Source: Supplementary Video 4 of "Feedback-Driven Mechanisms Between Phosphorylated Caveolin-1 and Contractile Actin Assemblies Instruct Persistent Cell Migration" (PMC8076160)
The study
The authors use human osteosarcoma (U2OS) cells to examine how the actin cytoskeleton and caveolin-1 (CAV-1), the main structural protein of caveolae, relate to each other and to cell migration. CAV-1 knockout (KO) cells were made by CRISPR/Cas9.

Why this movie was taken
It compares wild-type and knockout cells in a confined migration assay. Upper panel: wild type (WT); lower panel: CAV-1 KO. Cells are in straight PDMS microchannels, 50 µm wide and 50 µm high, coated with fibronectin, after adhering and spreading overnight. Phase contrast (grey) shows the cells and channel walls; blue is Hoechst, staining the nucleus, which the authors used for tracking. Imaging was with a 10× objective, one frame every 5 min for about 10 h; the printed clock (h:min) runs from 00:00 to 09:55. Scale bar 50 µm.

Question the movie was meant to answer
How do the shape and movement of cells along a channel compare with and without CAV-1?

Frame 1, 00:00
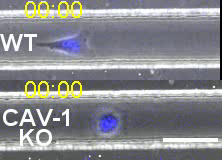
The system is a single U2OS cell crawling in a fibronectin-coated channel. Such cells normally advance by polymerising actin in a flat front lamella, gripping fibronectin through integrins, and using myosin II contraction along stress fibres to pull the nucleus forward and release the rear. The channel leaves essentially one axis of travel, so a cell must choose a front and a back and keep them. In other cells, CAV-1 builds caveolae that buffer membrane tension; at the rear of cells following a matrix they promote RhoA-driven retraction [PMC6863396], and CAV-1 also influences adhesion turnover [PMC3323582]. The experiment asks whether losing it changes polarity and movement.

The WT cell is already polarised. It spreads a thin, broad lamella on one side of its nucleus and tapers into a narrow tail on the other, about 50 µm end to end, a shape that predicts movement lamella-first, though one frame cannot show motion. The tail is probably held by rear adhesions under contractile tension.

The CAV-1 KO cell has no tail and no dominant front. Its body is compact, roughly 20–25 µm across, with a phase halo that suggests a thick, heaped-up mass around a round nucleus. A faint, straight margin lies across the channel several micrometres beyond the halo on one side, so a very thin lamella may already surround the body. A thick body with little spread could reflect loss of CAV-1, but also transient rounding or poor attachment; one cell at one moment cannot distinguish these.

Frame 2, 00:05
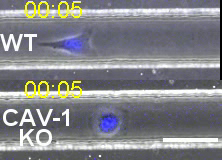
Neither cell clearly travels in these five minutes. The WT cell keeps its lamella-nucleus-tail polarity, but its apparent forward shift of about 2 µm is mostly field drift, because specks outside its channel move almost equally. Relative to those specks, the tail tip stays put and the nucleus gains well under a micrometre. One front corner of the lamella does look more drawn out toward the channel wall, which may be local actin-driven protrusion, though it is near the limit of resolution. A remodelling front with an unmoved tail would fit a rear still held by adhesions, before contraction frees it.

The CAV-1 KO cell's body stays rounded and in place. The faint margin across the channel on one side does not move either, so if it is a lamella it is not extending. Its Hoechst-stained nucleus shows no recognisable metaphase plate or separating chromosomes, so there is no direct sign of division, but five minutes is too short to exclude rounding for mitosis or to blame CAV-1 loss.

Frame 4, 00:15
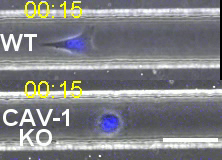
The WT cell now begins to translocate, with front, nucleus and rear all moving the same way. After correcting for drift using the specks outside the channel, its lamella edge, nucleus and tail tip each advance roughly 1.5–2 µm in ten minutes. The tail's movement updates the earlier picture of a held rear. Its adhesions now seem to be sliding or releasing, probably under myosin II tension, while the front keeps adding actin. Because the rear keeps pace, the cell moves without obviously lengthening. One front corner also reaches further toward the channel wall, supporting the local protrusion suspected earlier.

The CAV-1 KO cell keeps its rounded body. Its nucleus shifts by only about 1 µm, near the measurement limit, and the faint margin on one side does not extend in a way that could turn this into directed travel. Its halo looks slightly tighter, which could mean a little more rounding or a small focus change. The Hoechst signal still shows no metaphase plate, so the cause of the rounding stays open.

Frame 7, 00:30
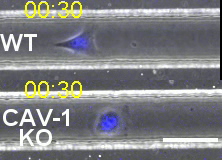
The WT cell is now retracting its rear, which has become the fastest-moving part of the cell. The tail tip advances about 12–13 µm in 15 minutes, the nucleus about 4 µm and the lamella edge only about 2 µm, so the cell shortens from roughly 50 to 40 µm. The tail comes in at a fairly even 4–5 µm per five minutes rather than snapping forward. This suggests that rear adhesions are sliding or letting go in sequence, probably under myosin II contraction, while front adhesions hold. Earlier the rear merely kept pace; now it catches up. The drawn-in tail may supply membrane and cytoplasm for later protrusion.

The CAV-1 KO cell goes nowhere, with its nucleus within about 1 µm of its earlier position. Its outline loosens and bulges slightly toward one side, so the earlier tightening did not last. On the other side the faint margin darkens near one channel wall without advancing, perhaps a thin lamella beginning to ruffle. Neither change sets up a clear front–rear axis, and the Hoechst signal still shows no metaphase plate.

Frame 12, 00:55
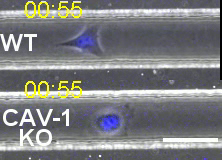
The WT cell has switched from pulling in its rear to pushing its front and nucleus forward. Over 25 minutes the lamella edge advances about 4 µm and the nucleus about 5 µm, while the tail tip moves only 1–2 µm and becomes thinner. The sliding rear has therefore nearly stalled, probably because the remaining adhesions hold again or contraction there has eased. Two cycles of extension and retraction out of phase would explain this, though only one alternation is visible so far. The front corners spread toward both channel walls, most clearly at one corner from about 00:45, leaving a slightly concave leading edge between them. That shape suggests adhesions anchoring the corners with contractile actin arcs strung between, but neither is labelled here.

The CAV-1 KO cell still does not travel: its nucleus shifts less than about 1 µm, and its outline and nuclear shape fluctuate. Its faint margin is now changing, however. From about 00:45 part of it bows out by some 5 µm into a darker, irregular edge while the rest stays in place, so it is probably a living lamella rather than debris. Protrusion has started locally, but the body does not yet follow it.

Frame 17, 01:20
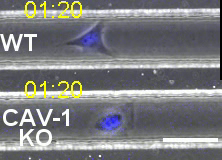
The WT cell keeps extending from its front while its rear stays put. One front corner leads, advancing roughly 10 µm along its channel wall; the other gains only about half that but reaches its wall, while the concave edge between them and the nucleus each move about 4 µm. The tail tip hardly moves as it thins. The cell lengthens again to about 50 µm, which favours the suggested alternation of extension and retraction, though a second rear retraction has not yet occurred. Adhesion at the corners probably lets actin-driven protrusion lead there, while tension holds back the edge between them.

The CAV-1 KO cell is now spreading and beginning to polarise. The parts of its thin lamella that had lagged catch up by about 5 µm, so that by 01:15 the irregular edge becomes a straight, sharp front across part of the channel, as the cell body flattens and its nucleus elongates. Mitotic rounding is therefore unlikely, and CAV-1 loss does not prevent protrusion. The nucleus moves less than about 1 µm, so protrusion is not yet coupled to translocation.

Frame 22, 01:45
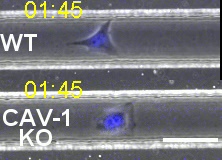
The WT cell is now moving its whole body, with tail, nucleus and concave front edge each advancing about 7–8 µm. The steps are staggered: most of the tail's advance comes in the first 15 minutes, whereas the nucleus moves mainly in the last 15 as the tail slows again. This second rear retraction, gentler than the first, supports the alternating cycle. Rear adhesions probably yield first, letting myosin II contraction bring the nucleus toward the anchored front. The trailing front corner closes part of the gap, gaining some 7 µm along its wall as it narrows to a point, while the leading corner gains at most about 4 µm and draws slightly inward, suggesting uneven protrusion or grip at the two sides.

The CAV-1 KO cell keeps its thin, straight-fronted lamella, but the edge barely advances. Its nucleus instead moves about 3 µm toward that front while its rear stays put, the first hint that protrusion and nuclear movement are coupling. Whole-cell translocation has not begun, possibly because the rear is still attached.

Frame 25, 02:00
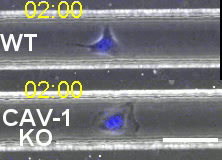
The WT cell is pulling its nucleus forward while its rear holds. The nucleus advances about 6 µm, mostly by 01:55, but the tail tip stays put, so the tail stretches into a thin strand. This fits the alternating cycle: tail adhesions again resist, probably until tension rises enough to free them. The trailing front corner, which had just been catching up, stops advancing and thins. Mainly in the last five minutes it withdraws about 4 µm from its wall while the nucleus shifts a similar distance toward the other wall. Probably adhesion there weakened under contraction, letting the better-anchored leading corner dominate.

The CAV-1 KO cell is still spreading rather than travelling. One corner of its front gains about 3 µm while the other stays in place, so the once-straight edge tilts. A faint, thin margin also appears behind the nucleus, suggesting some spreading at the rear, although its contrast is low. The nucleus barely moves, so the earlier hint of coupling between protrusion and nuclear movement has not been sustained. Protrusion on opposing sides could contribute to this stall.

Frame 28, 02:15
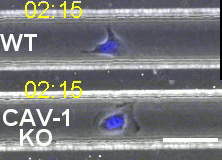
The WT cell is retracting its rear for the third time, completing another turn of the extension-retraction cycle. The nucleus moves first, gaining about half of its 4 µm advance in the first five minutes while the tail tip barely shifts. The tip then comes in by about 11 µm over the next ten minutes, as the tail bends, shortens and blunts. This order fits rear adhesions yielding after tension builds, probably through myosin II contraction. The body settles another 2 µm or so toward the wall of the leading corner, and a very thin lamella with an oblique edge begins to show ahead of the nucleus on that side, supporting stronger grip and protrusion there. The trailing corner remains a narrow spike, so it has not let go completely.

The CAV-1 KO cell still does not travel: its nucleus and front edge stay in place. Its central body becomes more sharply outlined by a brighter halo, suggesting slight thickening or contraction, while a dark fold or ruffle appears along the side behind one front corner. The anchored front is therefore still not pulling the nucleus forward.

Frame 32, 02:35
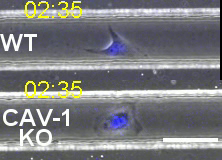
The WT cell is reorganising its anchors around a new front. Its nucleus advances about 6 µm, fastest at first, and moves another 1–2 µm toward the leading wall. The trailing front corner stays fixed and stretches, so the nucleus passes it; it now acts as a second trailing anchor. The smooth concave margin between this spike and the tail suggests contractile actin pulling against two adhesions. The tail lengthens a few micrometres rearward, perhaps straightening as tension returns, then shortens in the last five minutes, too little yet to call a fourth retraction. Ahead, the very thin lamella extends along the favoured wall, its oblique edge reaching some 20 µm beyond the nucleus by 02:30.

The CAV-1 KO cell reverses its contraction: its halo and side fold fade and its body flattens, exposing thin margins front and rear. After drift correction, the nucleus gains about 2 µm, but the front and rear margins barely move, so it is respreading without sustained travel.

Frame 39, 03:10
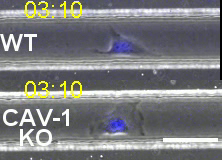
The WT cell completes a fourth rear retraction and then brings its nucleus forward, so the small shortening seen at 02:35 was its start. The tail tip comes in about 8 µm within ten minutes, blunting and hooking, while the nucleus barely moves. The tail then holds and thins again as the nucleus advances about 4–5 µm, mostly after 02:50. This tail-then-nucleus order repeats the second cycle and fits adhesions slipping, then regripping under myosin II tension. The side spike remains anchored but fades, probably thinning, while the faint lamella along the favoured wall reaches more than 10 µm farther.

The CAV-1 KO cell spreads in both directions without travelling. Its front straightens across the channel after 02:50 as the stretch behind the leading corner catches up, while its rear margin extends about 4 µm backward, making it nearly 50 µm long. Its nucleus moves about 3 µm sideways, toward a wall, with almost no net progress along the channel. Protrusion and spreading therefore persist without CAV-1; this cell appears to lack a dominant front, consistent with the earlier idea of opposing protrusions.

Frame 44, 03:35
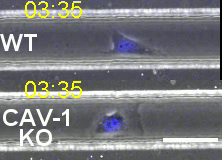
The WT cell keeps its direction, pulling its nucleus about 3–4 µm toward the front along the favoured wall. The thin leading lamella reaches roughly 6 µm farther, and the region just ahead of the nucleus darkens, probably as cytoplasm fills it. The side spike shortens by a few micrometres and its tip shifts forward, so this second trailing anchor is now slipping. The tail fades to a barely visible strand after 03:20. It may be thinning or retracting, and its contrast is too low to count a fifth retraction.

The CAV-1 KO cell moves its nucleus away from its straight front, about 5 µm backward and mostly by 03:30, while the front edge stays fixed and the thin rear margin draws in or fades. The body also thickens, with a bright halo or ruffle replacing the one on the opposite flank. Both margins therefore seem attached to a body that shifts between them, probably through changing contractile pull. This supports the absence of a dominant front in this cell: its protrusion persists without directing the nucleus.

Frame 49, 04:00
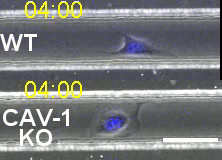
The WT cell speeds up, with its nucleus gaining about 8 µm, most of it after 03:45, and the faint leading tip a similar distance along the favoured wall. The margin between the two trailing anchors moves about 8–10 µm, fastest from about 03:45, and deepens into a smooth arc, as expected if contractile actin pulls between two adhesion sites. The side spike's tip follows by only about 5 µm, so this anchor slips but lags. The thin tail is again traceable, so its earlier fading did not mean complete retraction. Front extension and body movement now overlap more than in the earlier alternating cycles.

The CAV-1 KO cell is contracting into a smoother oval, with a halo all around it by 04:00 and the side ruffle gone. Its front becomes concave: one corner extends several micrometres along its wall while the middle and opposite side draw back about 3 µm. The nucleus moves only about 1–2 µm, so the front probably yields to contractile tension, except at one anchored corner, rather than pulling the cell forward.

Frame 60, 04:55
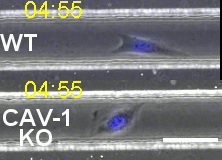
The WT cell is elongating toward its front. The leading tip, now darker and easier to trace, reaches about 13 µm farther along the favoured wall, while the nucleus follows by about 6 µm and flattens. Between 04:10 and 04:30 the arc between the two trailing anchors eases back 3–4 µm as the spike stays nearly fixed, so the body is stretching at both ends. Tension across the rear has probably relaxed, slowing full translocation without loss of direction. The tail looks several micrometres shorter by the end, though its contrast is too low to call a fifth retraction.

The CAV-1 KO cell dismantles its broad front. One corner withdraws, leaving a taper to the still-anchored other corner, so the cell becomes a slanted spindle. A thin margin meanwhile spreads behind the nucleus, its dark corner (possibly a ruffle) moving about 7 µm rearward after 04:10. The nucleus creeps only about 4 µm the opposite way, toward the old front. Protrusion may be shifting to the other end, but the body has not reversed.

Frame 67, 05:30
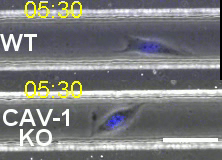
The WT cell resumes whole-body movement, transferring its rear load to one anchor. Its nucleus creeps by less than 2 µm until about 05:15, then surges some 5–6 µm by 05:30, and the margin behind it covers a similar total distance, whereas the leading tip gains only about 3 µm, so the body is catching up with its earlier extension. The side spike slips forward by roughly 8 µm and blunts, while the tail tip hardly moves and its strand becomes longer and more distinct. The tail therefore did not fully retract earlier. Probably the spike's adhesions yielded under myosin II tension while the tail's still grip; the late surge fits such a yielding.

The CAV-1 KO cell now looks more polarised toward its former rear. The thin margin there sharpens into a straight edge across much of the channel, with a fluctuating dark patch, probably a ruffle, and the nucleus shifts about 2 µm toward it. The old front narrows to a taper still fixed at one corner. This supports protrusion switching ends, but the new edge barely advances and the nucleus has reversed before, so committed reversal remains unproven.

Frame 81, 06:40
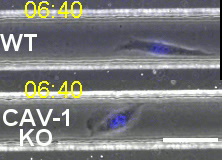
The WT cell becomes a long spindle, with forward protrusion outpacing rear retraction. Its leading tip advances about 18–20 µm along the favoured wall, mostly by 06:05 and again after 06:15, while the nucleus gains only about 8–9 µm, fairly steadily. The two-anchor rear collapses: the side spike is absorbed into the flank, the arc fills in, and darker, probably thicker cytoplasm extends back into a single tapering tail. The tail end remains near its old position, so the cell lengthens to roughly 90 µm. Probably the spike's adhesions gave way while those of the tail hold, storing tension rather than ending polarity.

The CAV-1 KO cell still pulls two ways. Its newer margin bulges outward by about 5 µm around a persistent dark ruffle, mostly by 06:15, but one corner stays fixed. The nucleus stays put until about 06:00, then shifts 2–3 µm toward the old, still-anchored taper as the body flattens and its halo fades. This weakens the case for reversal: protrusion continues without drawing the nucleus after it.

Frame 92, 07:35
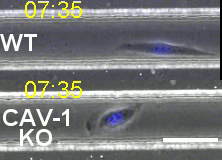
The WT cell has nearly stalled without losing its axis, holding a stretched spindle of roughly 90 µm. After drift correction, its nucleus advances only about 3 µm in 55 minutes, pausing around 07:00, and the leading tip, now close to the edge of view, gains about as much. The shoulder at its rear smooths away, leaving a straighter taper whose faint end cannot be tracked well enough to call a retraction. Probably front and rear adhesions are holding against each other, with tension pulling the body straight; slower front actin assembly could also explain the pause.

The CAV-1 KO cell contracts its body into a compact, bright-haloed oval while both ends stay put. The dark ruffle persists at the newer margin, now separated from the thickened body by thin lamella. From about 07:10 the nucleus drifts about 3 µm toward that margin and about 2 µm toward one wall, undoing its previous shift along the channel. Contractility and protrusion therefore both operate in this cell, but its nucleus still oscillates between opposing attachments instead of progressing.

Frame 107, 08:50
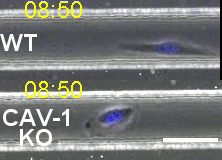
The WT cell ends its pause by pulling its nucleus forward again, still without freeing its rear. After hardly moving until 08:25, the nucleus advances about 4–5 µm by 08:50. The leading tip dims or draws back slightly beforehand, then extends to the edge of view. Meanwhile the faint tail end stays put and the rear taper narrows behind a bulging nuclear region. This supports a stall in which front and rear held against each other: a renewed front grip probably let actomyosin move the nucleus while rear adhesions resisted.

The CAV-1 KO cell loosens its long-held taper, which after 08:25 shortens by several micrometres and blunts into a thin, rounded margin. Thin lamella also spreads along the flank facing the opposite wall. The dark ruffle at the newer margin becomes more compact but does not advance, and the nucleus shifts only 1–2 µm. Releasing this anchor therefore has not yet produced travel, so opposing attachment alone may not explain the cell's immobility; its protrusions also lack a consistent direction.

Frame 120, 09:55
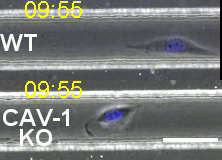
The WT cell partly frees its rear again, easing the stretched phase in which front and rear held against each other. The nucleus gains about 3 µm by 09:10 and then slows. The tail tip comes in by about 5 µm between 09:20 and 09:35, and the nucleus moves another 2 µm or so afterwards. This order repeats the earlier tail-then-nucleus cycles and fits rear adhesions yielding under myosin II tension. The rear thins to a strand as the body widens around a rounder nucleus, so side-to-side compression of the nucleus has probably eased. The cell still spans more than 80 µm, with its front tip at the edge of view.

The CAV-1 KO cell re-forms its thin taper along the same wall by 09:45, so the release noted at 08:50 did not last, and its flank lamella draws in. The ruffle at the opposite margin spreads into a dark arc about 12 µm long without advancing.

Over the whole record the WT nucleus travelled about 95 µm along the channel; the KO nucleus wandered within about 8 µm along it and ended only about 4 µm from its start on that axis, having drifted about 7 µm sideways toward the wall of its taper. This KO cell protrudes and contracts but lacks lasting polarity, though one cell per genotype cannot establish CAV-1 loss as the cause.

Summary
A crawling U2OS cell extends a front, grips fibronectin, pulls its nucleus forward and releases its rear. The WT cell did this throughout, keeping one direction. From 00:15 to about 02:45 it alternated front extension with four rear retractions. Between 02:00 and 02:35 one front corner stayed behind as a second trailing anchor while protrusion continued along the opposite wall. Its nucleus then moved in bursts, notably at 03:45–04:00 and 05:15–05:30. That anchor gave way by 06:40, leaving a spindle about 90 µm long, which nearly stalled until 08:25 and partly freed its rear at 09:20–09:35. The nucleus ended about 95 µm from its start.

The CAV-1 KO cell started with a rounded body and at most a faint, thin margin around it, built a straight-fronted lamella between 00:45 and 01:20, and spread both ways by 03:10. From 04:00 it narrowed into a slanted spindle while a ruffled margin formed at the other end. Its nucleus wandered within about 8 µm along the channel and finished about 4 µm from its start on that axis, with a sideways drift of about 7 µm. Adhesion and myosin II explanations are inferred; neither was labelled.

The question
For these two cells the difference is clear. The WT cell is front–rear polarised at 00:00, 01:20 and 02:35, then elongates along the channel (05:30, 09:55), advancing at roughly 10 µm per hour overall. The KO cell has a rounded body at 00:00, is shorter and broader at 01:20 and 02:35, and slanted with opposed ends at 05:30 and 09:55; it makes protrusions but no sustained progress. For the effect of CAV-1 the movie answers only partly. It shows one cell per genotype, the two cells began in different states, and no re-expression control is included. Reduced persistence without CAV-1 is consistent with the movie, not established by it; in other work CAV-1 promotes migration in some cell types and inhibits it in others [PMC3323582].

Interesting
First, the WT cell slowed as it stretched: its nucleus averaged about 15 µm per hour to 02:35, 10 to 05:30 and 6 afterwards. Rear release may limit its speed, though repeated Hoechst illumination could also slow a cell. The slowing is clear, the cause a guess; image paxillin and myosin II in many cells, with an unstained control, and test mild ROCK inhibition.

Second, the KO cell kept a dark ruffle at one margin from about 04:15, which advanced at first but hardly at all after about 06:15. Actin may assemble there without productive adhesion, or membrane may fold back. In the study's higher-magnification phase movie, a KO cell without a clear front has dark ruffles on many sides of its margin, which favours a ruffle here too. Its persistence is fairly certain, its identity less so; use LifeAct with paxillin, at higher magnification, and CAV-1 re-expression.

Third, both cells turned a former front corner into a lasting attachment: the WT cell later released it, whereas the KO cell's taper shortened around 08:50 but re-formed by 09:45. CAV-1 may aid adhesion release. In matrix-guided A2780 cells caveolae activate RhoA at the rear, and CAV-1 knockdown impairs rear retraction [PMC6863396]; but this KO cell never formed a stable rear, so with one cell each the link is speculative. Measure adhesion lifetimes and RhoA activity in both genotypes, and vary channel width.

